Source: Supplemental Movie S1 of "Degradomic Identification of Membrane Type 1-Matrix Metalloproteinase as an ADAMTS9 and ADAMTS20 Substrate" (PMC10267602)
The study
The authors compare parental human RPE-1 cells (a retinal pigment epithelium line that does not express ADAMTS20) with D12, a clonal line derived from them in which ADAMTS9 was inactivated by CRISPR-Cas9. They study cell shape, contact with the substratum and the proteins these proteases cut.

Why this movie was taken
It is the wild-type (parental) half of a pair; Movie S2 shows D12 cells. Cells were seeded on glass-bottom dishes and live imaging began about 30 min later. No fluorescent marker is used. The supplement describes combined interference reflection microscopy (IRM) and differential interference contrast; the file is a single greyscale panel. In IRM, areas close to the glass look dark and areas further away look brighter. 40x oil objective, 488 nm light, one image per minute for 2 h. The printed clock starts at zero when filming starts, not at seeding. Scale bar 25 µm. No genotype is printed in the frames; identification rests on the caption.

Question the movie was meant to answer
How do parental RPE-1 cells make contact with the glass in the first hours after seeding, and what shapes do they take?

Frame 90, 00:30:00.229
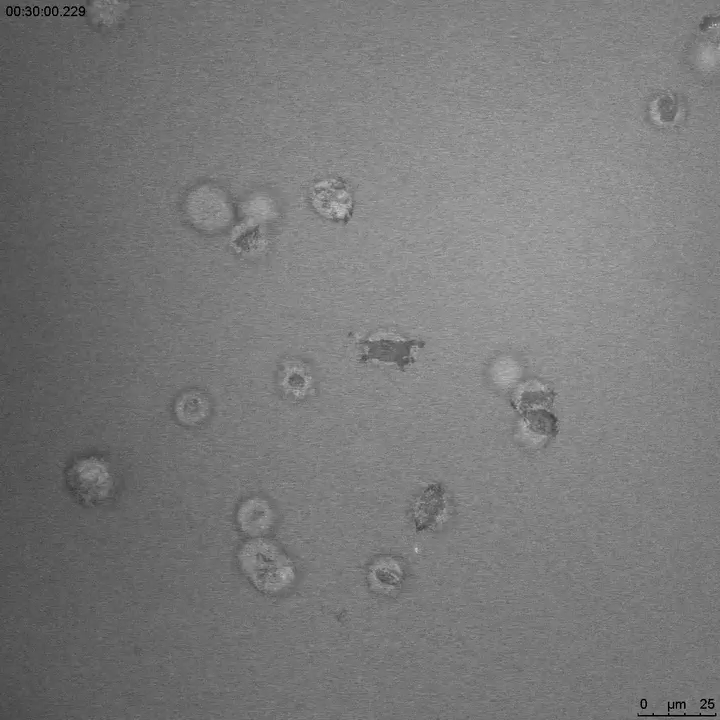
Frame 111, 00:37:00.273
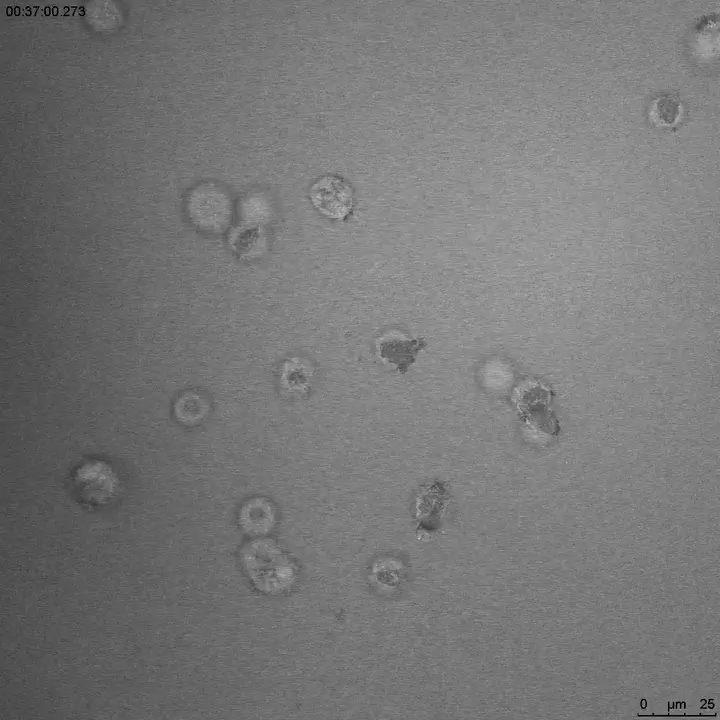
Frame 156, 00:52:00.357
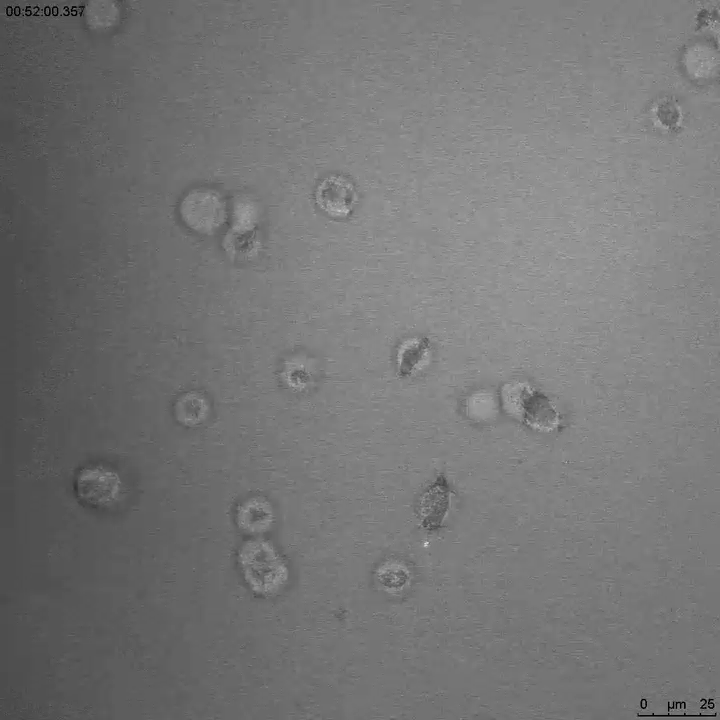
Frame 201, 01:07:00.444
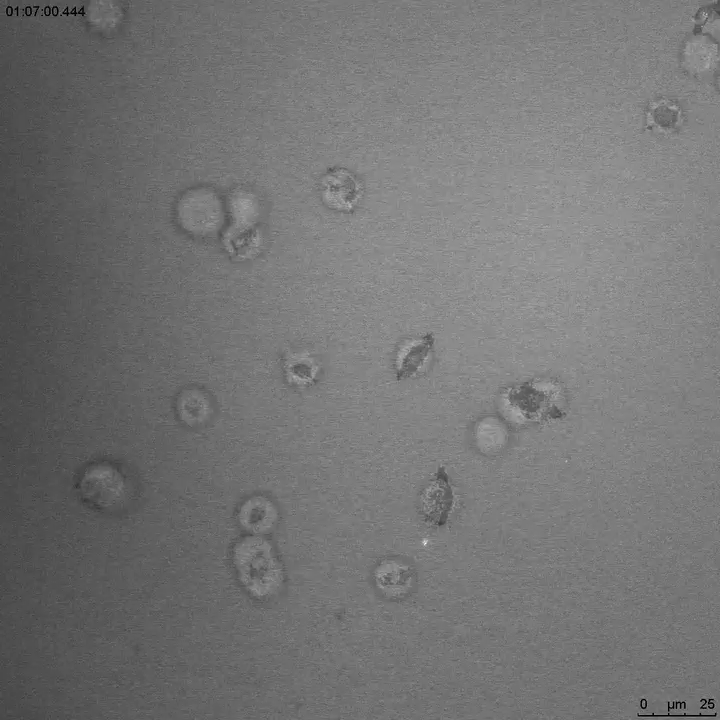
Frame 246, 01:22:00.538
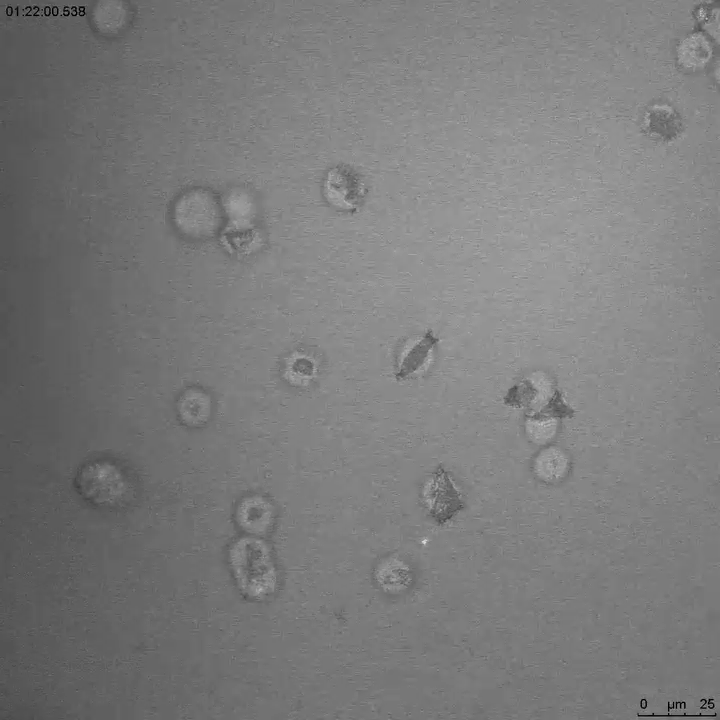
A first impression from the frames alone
Loss of one end anchor is followed by collapse, a new diagonal axis and re-elongation. Seen: the crescent lies nearly horizontal until about 00:30, loses one end at about 00:32–00:34, becomes a triangle by 00:37, a diagonal strip by about 00:47, and then lengthens with end pads while both flanks stay raised. Established: contractile cells reshape between discrete adhesions. Inference: release of one anchor reset the polarity axis to the line joining the surviving footholds. The cell then elongated before spreading, rather than spreading and then polarising. The sequence is well resolved but comes from one cell.

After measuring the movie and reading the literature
Cell lets go on one side, turns, regrows
In one freshly seeded human retinal cell, grips on the left side of the cell let go of the glass, the contact area halved, and within about ten minutes the cell lay along the line joining two remaining grips, one of which had formed before the release, and then lengthened along that line for over an hour.

What cannot be tested comes first. These films are label-free and nothing was severed, so neither cause nor contractility can be shown, and the sequence is seen in one cell. Of three S1 cells with followable elongated footprints, one shows it; of two that lost an elongated contact, one re-elongated and the other rounded without finding a new axis.

In that one cell the observation is real. For half an hour its contact with the glass is a nearly horizontal crescent of about 119 µm2 with dark pads at its corners. At 24 min a new pad appears at the lower right. Between about 28 and 33 min both left pads are lost, leaving specks behind. The left edge retracts about 13 µm while the upper-right and lower pads shift 1-2 µm. The footprint becomes a triangle, shrinks to about 60 µm2 and from 40 min lies near 50°, holding that direction to the end while it lengthens from 15.5 to about 25 µm without widening. Small field drift and a neighbour of steady area argue against an artefact, although contrast dips somewhat at the minimum and drift is not established after 90 min.

The interpretation is partly supported. Before the axis turned, the line between the two later survivors was 51-57°; the later axis is 46-57°. But a footprint with two contacts must lie roughly along the line joining them, the pad line runs a few degrees steeper than the axis after the turn, and a small third right-hand stub makes the choice of pair partly post hoc. More telling is that the direction holds for about 75 min. The lower pad preceded the losses, so release may have exposed an axis already forming, or followed from it; 'reset' is not shown. 'Elongated before spreading' is wrong, since the cell began spread and elongated.

Other evidence goes against a general rule. Another S1 cell turned gradually with no collapse. D12 cells at 30 min offer no test. One D12 cell at 24 h dropped a corner with only a small, unstable turn, and two in S4 showed nothing similar.

The source paper arrows this cell in a first-frame still in Fig. 1A but I found no account of its history; Figs 7 and 8 and the movie captions do not show it. The nearest opened paper reports retraction then extension on a new axis in stretched epithelial cells. What remains is one spontaneous example in early spreading: a new case of a known kind. Severing the old or new pad in many cells would separate release-led from protrusion-led turning.

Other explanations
1. Protrusion-led: the new lower pad came first and the left side was withdrawn after. For: pad at 24 min, losses from 28-30 min, area peak 27-28 min. Against: old axis and new pad coexist for several minutes. It is a variant of the same general explanation and cannot be separated with one cell; about 0.45 within it.
2. Independent turnover of pads, no causal link. For: the lower cell turns slowly from about 62° to about 100° without area collapse; the bottom strip cell loses its elongated contact over about 26-40 min and does not re-elongate. About 0.25.
3. Shared disturbance near 30 min, since the strip cell shrinks at about the same time. Against: the lower cell does not shrink. About 0.1, and could act together with the above.
4. Focus or drift. Against: small drift, near-stationary survivors, steady lower cell, specks left behind. Modest contrast loss at 44 min counts slightly for it. Below 0.03.
5. Contact with a neighbour. None touches the cell in the frames viewed. Below 0.03.

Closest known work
Nearest, opened in passages: PMC8292395. NRK epithelial cells under cyclic stretch reorient by retraction then extension on the perpendicular axis; blocking myosin II suppressed both, and the authors suggest retraction at one end triggers protrusion elsewhere. Same: retraction followed by extension on a new axis. Differs: imposed stretch, many cells, not early spreading. What is left as new: only that one unstretched RPE-1 cell, 30 min after seeding, does something similar spontaneously, with the new-axis pad visible in IRM before release.
PMC7463699 (passages): spreading Rat2 fibroblasts; reviews rear-first polarisation; FAK-depleted cells elongate by protruding at both ends. Differs: knockdown, no anchor-loss axis switch in the passages read.
PMC6310885 (passages): about 60% of Vero cells spread anisotropically from several short lamellae. Differs: no anchor-loss sequence in the passages read.
PMC5863766 (passages): rear retraction can break symmetry first, in Dictyostelium with a repellent.
PMC11743931 (passages): model of tension-stabilised adhesions and elongation.
Chen 1979 on induced spreading in fibroblasts is only a reference listed in PMC8292395; not opened. Searches cover titles and abstracts only.

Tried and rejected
First crop cut the cell off; redone. Debris centroids were too noisy for drift; replaced by masked whole-field registration and speck matching. Registration jumps up to 5 px at 60-90 min are not matched by the speck (within 2 px), so probably moving neighbours. Dark-debris matching failed, and speck matching failed after 90 min. The loosest threshold gives unstable aspect ratios after 48 min; middle and strict thresholds used. Trackers on ring-like cells and the late strip cell are unreliable. First S3 segmentation merged two cells; redone, still noisy. Rejected as worded: 'elongated before spreading', because the cell was already spread and elongated (119 µm2, aspect ratio 2.6).

